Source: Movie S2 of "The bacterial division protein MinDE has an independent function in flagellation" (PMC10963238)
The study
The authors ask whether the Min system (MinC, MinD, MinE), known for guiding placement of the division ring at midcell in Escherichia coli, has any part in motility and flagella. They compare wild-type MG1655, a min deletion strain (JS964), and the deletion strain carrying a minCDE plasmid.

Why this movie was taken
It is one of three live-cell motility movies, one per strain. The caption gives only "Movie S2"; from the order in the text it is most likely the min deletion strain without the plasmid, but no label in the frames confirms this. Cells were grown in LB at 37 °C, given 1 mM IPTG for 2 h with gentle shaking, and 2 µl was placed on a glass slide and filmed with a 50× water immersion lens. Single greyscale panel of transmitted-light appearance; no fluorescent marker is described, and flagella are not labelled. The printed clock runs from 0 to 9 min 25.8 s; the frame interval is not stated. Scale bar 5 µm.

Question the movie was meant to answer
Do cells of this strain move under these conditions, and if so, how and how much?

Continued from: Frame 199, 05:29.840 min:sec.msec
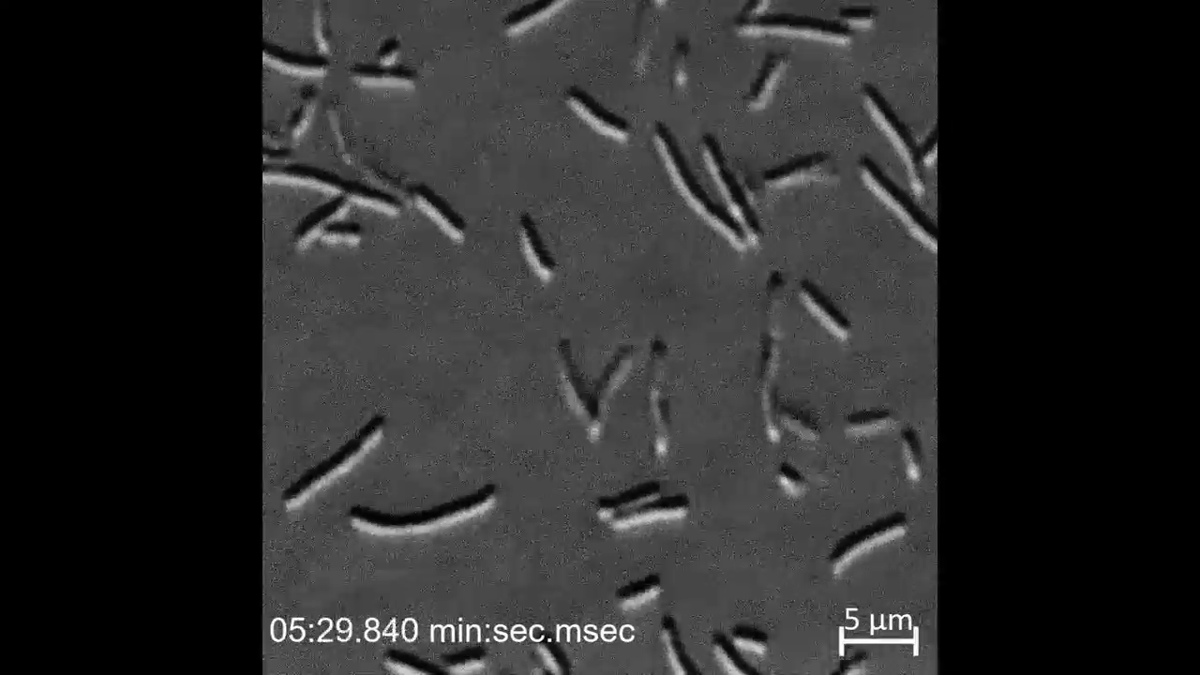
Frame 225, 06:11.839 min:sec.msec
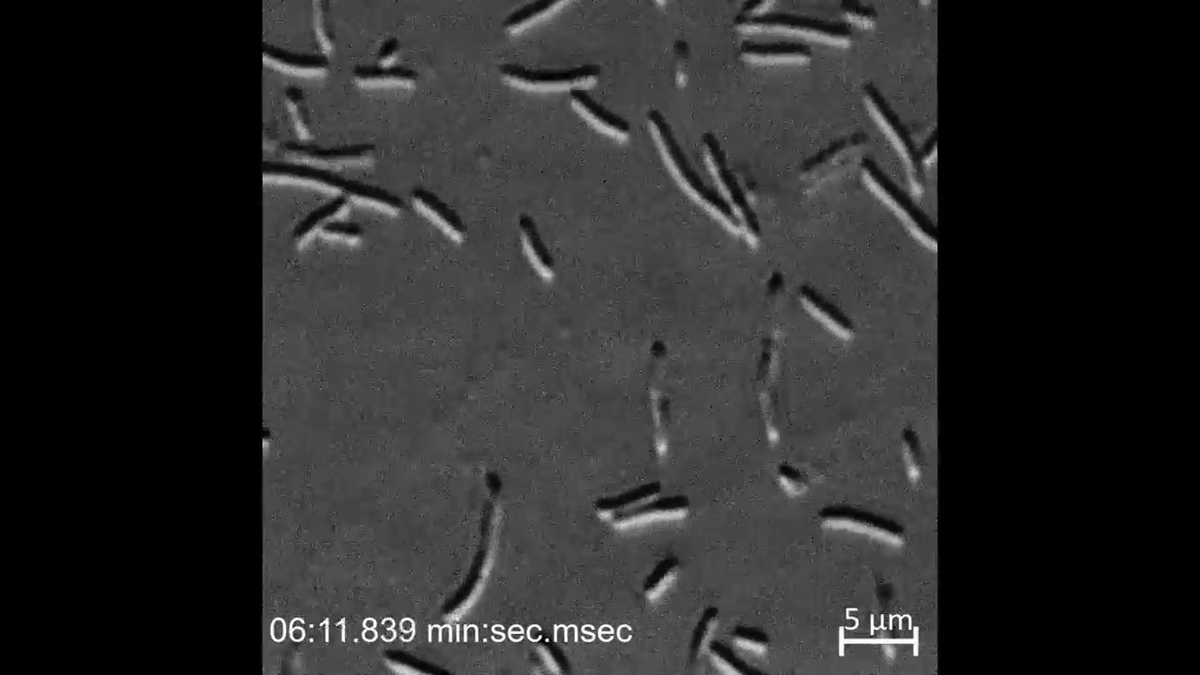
The 10 µm bent cell has gone from bursts of travel to a slow pivot, so its propulsion is not continuous. From 5:35 to 6:11 it turns about 55–60°, mostly in one sense with a brief step back at 6:02, its curve unchanged, while one pole stays within about 2–3 µm and the other sweeps round. Partial attachment near that pole would explain this. Weak flagellar torque could drive the turn, but at under 2°/s diffusion could nearly suffice. A roughly 6 µm rod lies alongside at 5:43 and may have nudged it, yet the turn continues after the rod has gone by 5:49.

The 8–9 µm neighbour had settled only briefly: it swings level by 5:35, slides to and fro by a few micrometres along its own axis, and has left by 5:47. The curved rod makes its widest swing so far, about 85° between 5:29 and 5:35, then reverses without a full turn, so its far pole still seems held by a yielding patch. Visitors keep lodging and leaving, while the lower pair stays fixed, excluding stage drift.

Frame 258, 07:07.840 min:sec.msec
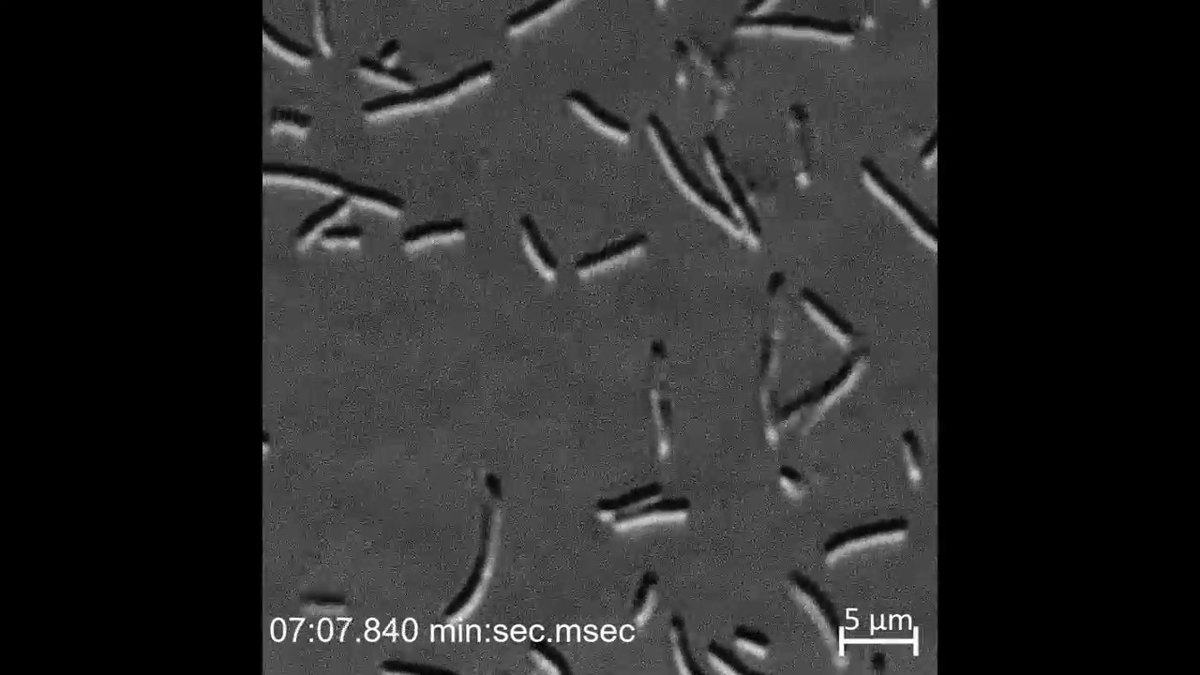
Attachment is working both ways in this interval: some cells lodge firmly while others tear loose. The 10 µm bent cell, which had been pivoting, now holds the same place and angle throughout, so a second contact with the glass has probably formed; one pinned pole should still let it jitter.

Meanwhile attached cells leave. A roughly 7 µm rod near the upper edge, lodged there only since about 6:05, rocks about one end until 6:38, swings sharply at 6:40, recorded as crossing faint outlines, and is gone by 6:46. A long-held rod at the right leaves by 6:58.

A 4 µm rod near the long left-hand cell sits still until 6:34, turns slightly, then flips about 130° around one pole within 2 s at 6:42–6:44. It tilts up by 6:50, holds until 7:04, and within 4 s lies on the opposite side. Diffusion would usually turn such a rod only some 15° in 2 s, so flagellar torque, or a push, is likely.

A faint, sinuous outline about 14 µm long at 6:59 looks like two overlapping outlines of one 7–8 µm cell caught in motion, and a sharp cell of about 8–9 µm arrives nearby at 7:04 and stops by 7:06. They may be the same cell, swimming in and lodging.

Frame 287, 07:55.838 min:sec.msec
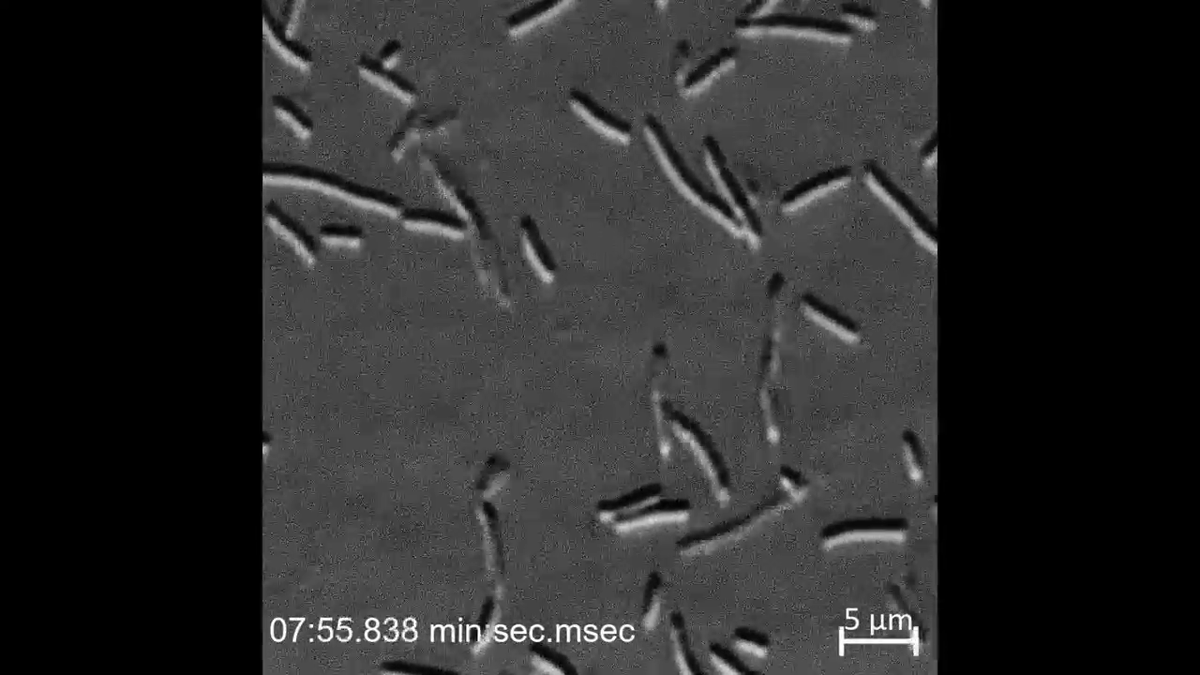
An overlong cell now crosses the clearing in plain view. A curved cell about 10 µm long enters from the left edge at 7:46, as a doubled outline, and is followed sharply through four frames: it pauses until 7:50, then advances about 3.5 µm along its own axis in each of two 2 s steps by 7:54, with its shape kept, and has gone by 7:56. Held cells around it stay put and diffusion would usually give only about a micrometre per step, so flagellar propulsion is very likely.

A cell of about 8–9 µm shows the same drive with reversals. It slides some 5 µm along the glass and tips over by 7:22, jumps back about 4 µm by 7:26, retreats again by 7:30 and is gone by 7:38. Elongated *E. coli* cells are known to run, stop and reverse more than tumble [PMC5435708].

The 10 µm bent cell holds until about 7:38, then turns about 15° and shifts roughly 2 µm by 7:55, so its firmer contact was temporary. A 4 µm rod off the end of the long left-hand cell is found on every side of one pole, sweeping about 200° in one sense between 7:18 and 7:32. That is wider than the curved rod's arcs and suggests a flexible tether, perhaps a flagellum. The curved rod only levels, then holds.

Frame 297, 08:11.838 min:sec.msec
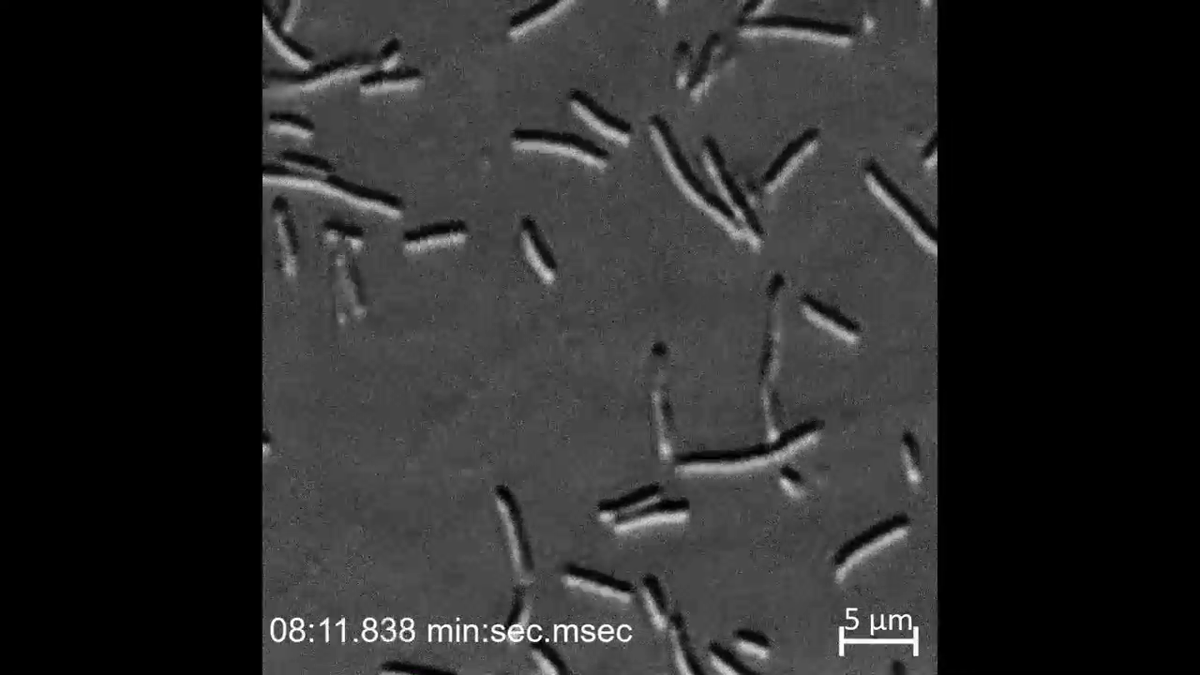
Very long cells are still passing between the liquid and the glass, and this time one is seen to lodge. The roughly 7 µm curved cell in the clearing turns about 30° by 8:00 and has left by 8:02, when two half-contrast outlines of about 6 µm lie end to end ahead of its former place; they are probably this one cell caught twice as it swims off. A curved cell about 10 µm long is recorded at two angles at 8:02, lies sharp some 8–9 µm away at 8:04, and a long faint outline slants through the same region at 8:06. If these are one cell, it is swimming and turning through the clearing.

At 8:08 a doubled long outline lies below the two upright faint rods. By 8:10 it is one sharp, roughly 10 µm cell a few micrometres farther along its axis, and it then stays put. One cell moving during exposure explains the doubling. Thrust is plausible, and contact with the rods may have helped stop it.

A 6 µm rod also settles near the fan-shaped cluster by 8:08. The curved rod tilts about 30° again around its far pole, while the 4 µm rod merely rocks, within the reach of diffusion. The lower pair stays fixed.

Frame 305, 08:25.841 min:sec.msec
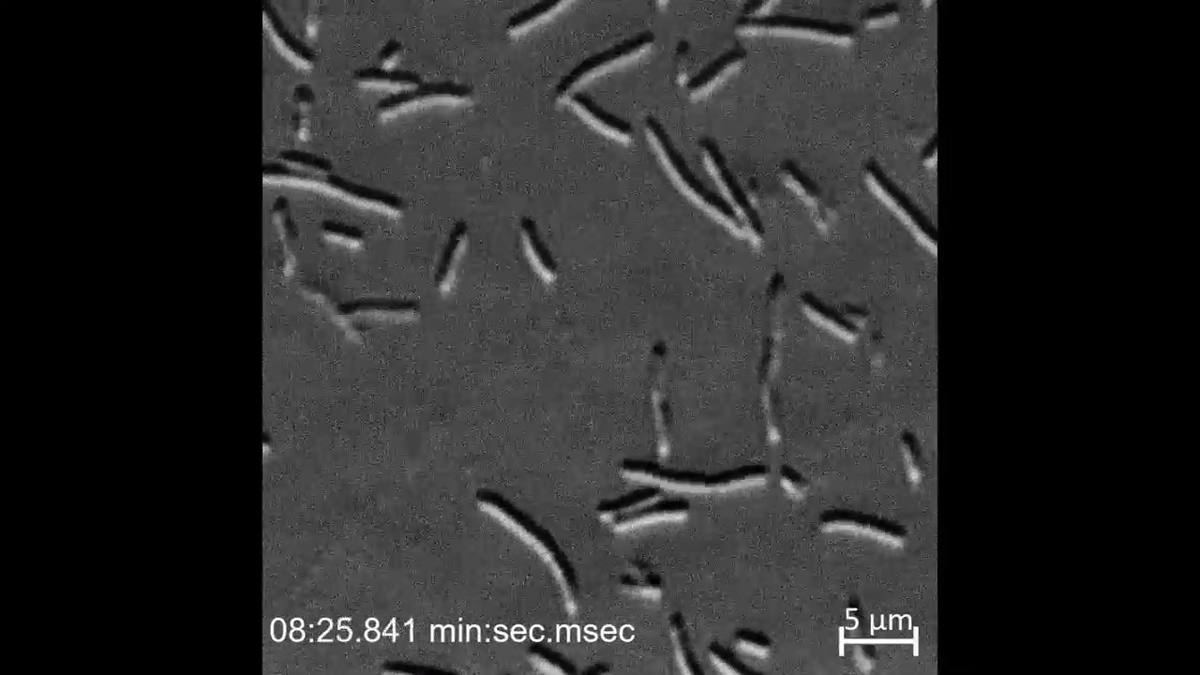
Lodging on the glass is again proving temporary, even for the overlong cell that had just stopped below the two upright rods. It slides back about 2 µm along its axis by 8:13, creeps on, jumps about 3 µm farther with a tilt by 8:22, then returns about 2–3 µm by 8:24. The upright rods and lower pair stay fixed, so drift is excluded. Steps of 3 µm in 2 s exceed what diffusion usually gives a cell this long, so thrust that reverses is the likely cause; jammed *E. coli* are known to back up without turning round [PMC7326100]. A yielding contact with the upright rods could also pull it back.

Another roughly 10 µm curved cell, probably the bent one followed earlier, swings about 30° near its upper pole by 8:13, then holds. That is faster than diffusion usually allows, favouring torque or a push; a rod touching its lower pole at 8:13 is gone by 8:17.

The 5 µm curved rod stays still until a visitor touches it at 8:19, then swings nearly 50° by 8:25, so contact may have helped. The 6 µm rod newly settled by the fan-shaped cluster shifts by 8:13 and is gone by 8:15.

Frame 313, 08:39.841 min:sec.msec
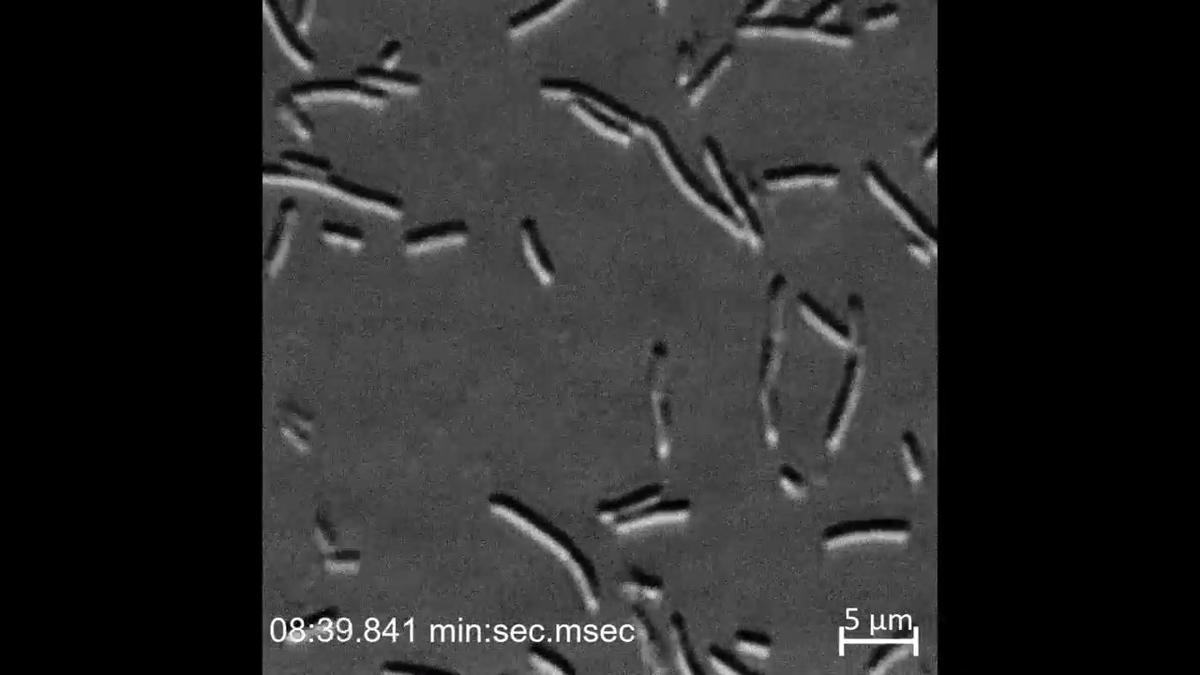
The overlong cell below the two upright rods now breaks free and gives the fastest advance of any long cell here. It slides roughly 3 µm by 8:27, tilts against the right-hand upright rod and pauses until 8:31. By 8:33 that place is empty and a cell of matching length lies ahead, its trailing pole near where the leading pole had been. If this is the same cell, it covered about 10 µm in 2 s along its own heading, far beyond diffusion. Flagellar thrust is therefore likely, which strengthens the same reading of its earlier slides. It rests until 8:36, backs off about 3 µm by 8:38 and stops across a held rod.

Elsewhere, tethering dominates. A rod at upper left swings to both sides of its neighbour, apparently from one pole. The 4 µm rod turns roughly 90° between 8:29 and 8:33; torque, diffusion or a passing visitor could explain it. The 10 µm bent cell only creeps about 1 µm, while the lower pair stays fixed.

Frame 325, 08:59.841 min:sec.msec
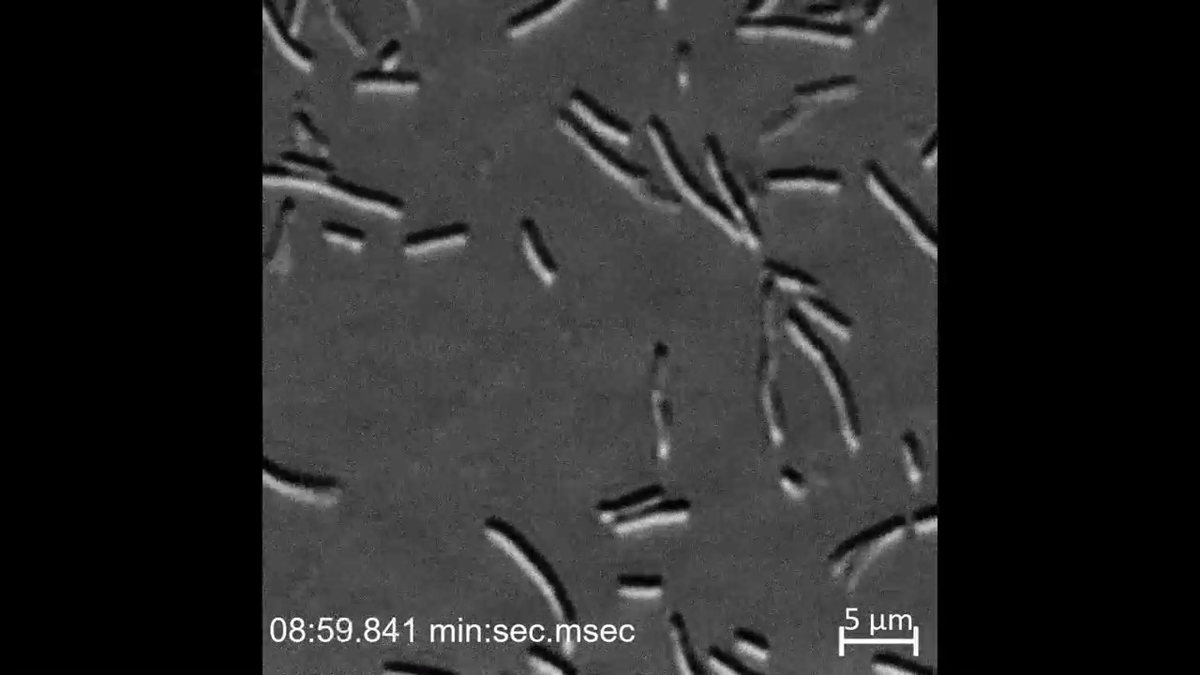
Lodging keeps failing in overlong cells. The roughly 10 µm cell that had stopped against a held rod stays until 8:46, swings by 8:50, and by 8:52 a matching cell tilts the opposite way. If it is the same cell, it turned about 50° in 2 s, faster than diffusion usually allows, so flagellar torque is likely. It then shuttles along its own axis, about 4 µm forward by 8:54 and about 3 µm back by 8:56, before holding still. Such run-and-reverse motion is known in elongated *E. coli* [PMC5435708].

A roughly 7 µm rod by the fan-shaped cluster also seems held near one pole: it appears to swing wide by 8:41, lies beside its neighbour again by 8:45, then rocks through smaller angles. Neighbour contact or a yielding tether could limit it.

Faint, segmented outlines about 14 µm long at 8:41 and 12 µm at 8:55 are probably not filaments: each is two outlines of about 6 µm nearly end to end, and after the second a single rod of about 6 µm pivots there and stays. One swimmer caught twice in a frame moves about its own length within it. The rod that swung at upper left is gone by 8:45. The 10 µm bent cell slides about 2 µm by 8:55, where thrust remains uncertain; the lower pair stays fixed.

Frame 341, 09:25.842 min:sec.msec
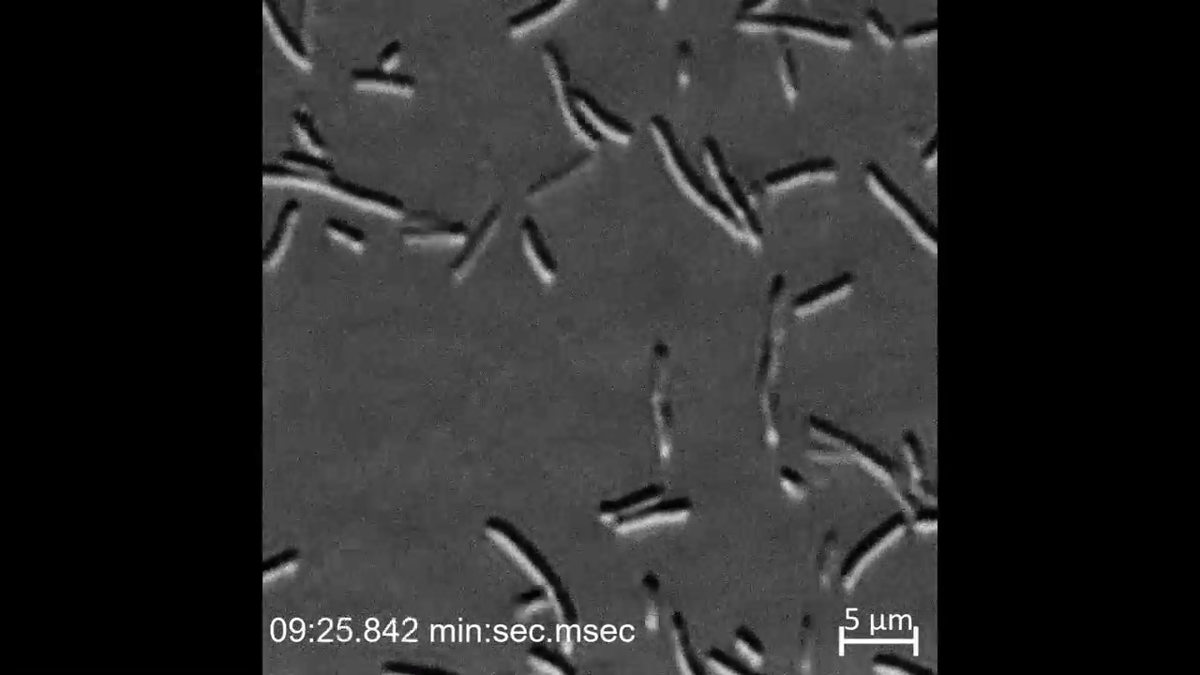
Cells of this strain, overlong ones included, are still moving at the end of the movie, in bursts interrupted by attachment. The roughly 10 µm curved cell beside the right-hand upright rod turns slightly by 9:05, then advances about 6 µm along its heading in one 2 s step, until its leading pole meets a held rod at 9:07. It backs off about 2 µm by 9:11, rests until 9:17, and then rocks forward and back. The upright rods and lower pair stay fixed and diffusion would give only about a micrometre, so flagellar thrust on a loosened cell is likely; the retreat could be recoil, reversed thrust or diffusion.

The 7 µm rod by the fan-shaped cluster swings about 50° each way around the pole near its neighbour, which supports a yielding tether. A short rod below the lower pair turns upright between 9:11 and 9:17, where diffusion could suffice. Visitors still come and go within seconds, and one curved rod of about 7 µm lodges against the left-hand upright rod at 9:09 and has gone by 9:15.

So motility persists, probably flagellar and often hindered by the glass. Flagella are unseen, and this movie alone cannot show whether motility differs from wild type.

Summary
*E. coli* cells swim by rotating flagella with ion-driven motors; near glass, adhesion competes with that thrust. Here the population is divided between held and mobile cells, and individuals switch between the two. Rods leave and arrive from the first seconds, and the wedged short rods of the fan-shaped cluster go at about 1:48–1:50. Cells held near one pole swing in sudden steps separated by rests; the lower-right curved rod does so throughout, without a visible full turn.

Overlong cells also move. A 10 µm bent cell steps about 3 µm at 3:18–3:20, stalls, then shoots about 5 µm between 5:01 and 5:03 and continues in bursts until 5:23. Another long cell is followed across the clearing at 7:46–7:54, advancing about 3.5 µm in each of two 2 s steps, and one lodges by 8:10 and probably darts about 10 µm between 8:31 and 8:33. A similar cell advances about 6 µm by 9:07, then backs off. Fixed neighbours drift only about 0.7 µm in the whole movie. Contact, diffusion and yielding adhesion probably contribute to the smaller movements.

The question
Cells of this strain do move: they glide, reverse, pivot, attach, detach and swim through, and overlong bodies take part. The best evidence for active propulsion is the tracked crossing at 7:46–7:54, the steps at 3:18, 5:01 and 9:05, and the probable dart at 8:31, which exceed expected diffusion while neighbours stay put. Fast visitors are recorded twice within a frame, often about a body length apart, so they travel at 3 µm/s or more. Flagellar thrust is the likely cause, but flagella are unseen. Much of the population stays held, so neither the motile fraction nor free-swimming speed can be measured.

The other two movies show a contrast. They hold only a few short rods, up to about 4 µm, nearly all held still, with a few loose cells wandering slowly. Objects seen in one frame only appear in about 60% of frames here, against about 9% and 3% there. The long cells fit the min deletion, so the comparison suggests more motile cells without Min. But strains are unlabelled, the other fields hold far fewer cells, and one field per strain cannot separate motility from crowding or adhesion.

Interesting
1. Overlong cells travel in bursts, reverse without turning round, and keep their bend. Elongated *E. coli* made by blocking division also change from run-and-tumble to run-and-stop/reverse, and 10 µm cells swim at about 11 µm/s [PMC5435708], so length alone might produce this pattern. I am fairly confident of the bursts and reversals, less of the cause. Fast imaging with labelled filaments, plus *motA* and *fliC* mutants, would separate thrust from diffusion.

2. Pole-held cells behave in two ways. The curved rod swings in limited arcs and reverses, which suggests a yielding adhesive patch; the 4 µm rod visits every side of its pole and sweeps about 200° in one sense, more like a flexible tether, perhaps a flagellum. Confidence is moderate. Interference reflection imaging could locate contacts; mutants lacking type 1 fimbriae or curli, or non-stick glass, could identify the adhesin.

3. Faint, segmented outlines 11–14 µm long (4:51, 6:59, 8:02, 8:41, 8:55) look like giant filaments but are probably single cells of 6–8 µm caught at two places in one frame: each part has about half the normal contrast, overlaps regain it, and a single rod sometimes follows. Confidence is high for 8:02 and 8:55, moderate for the others. Faster imaging would confirm this and turn the spacing into swimming speeds.

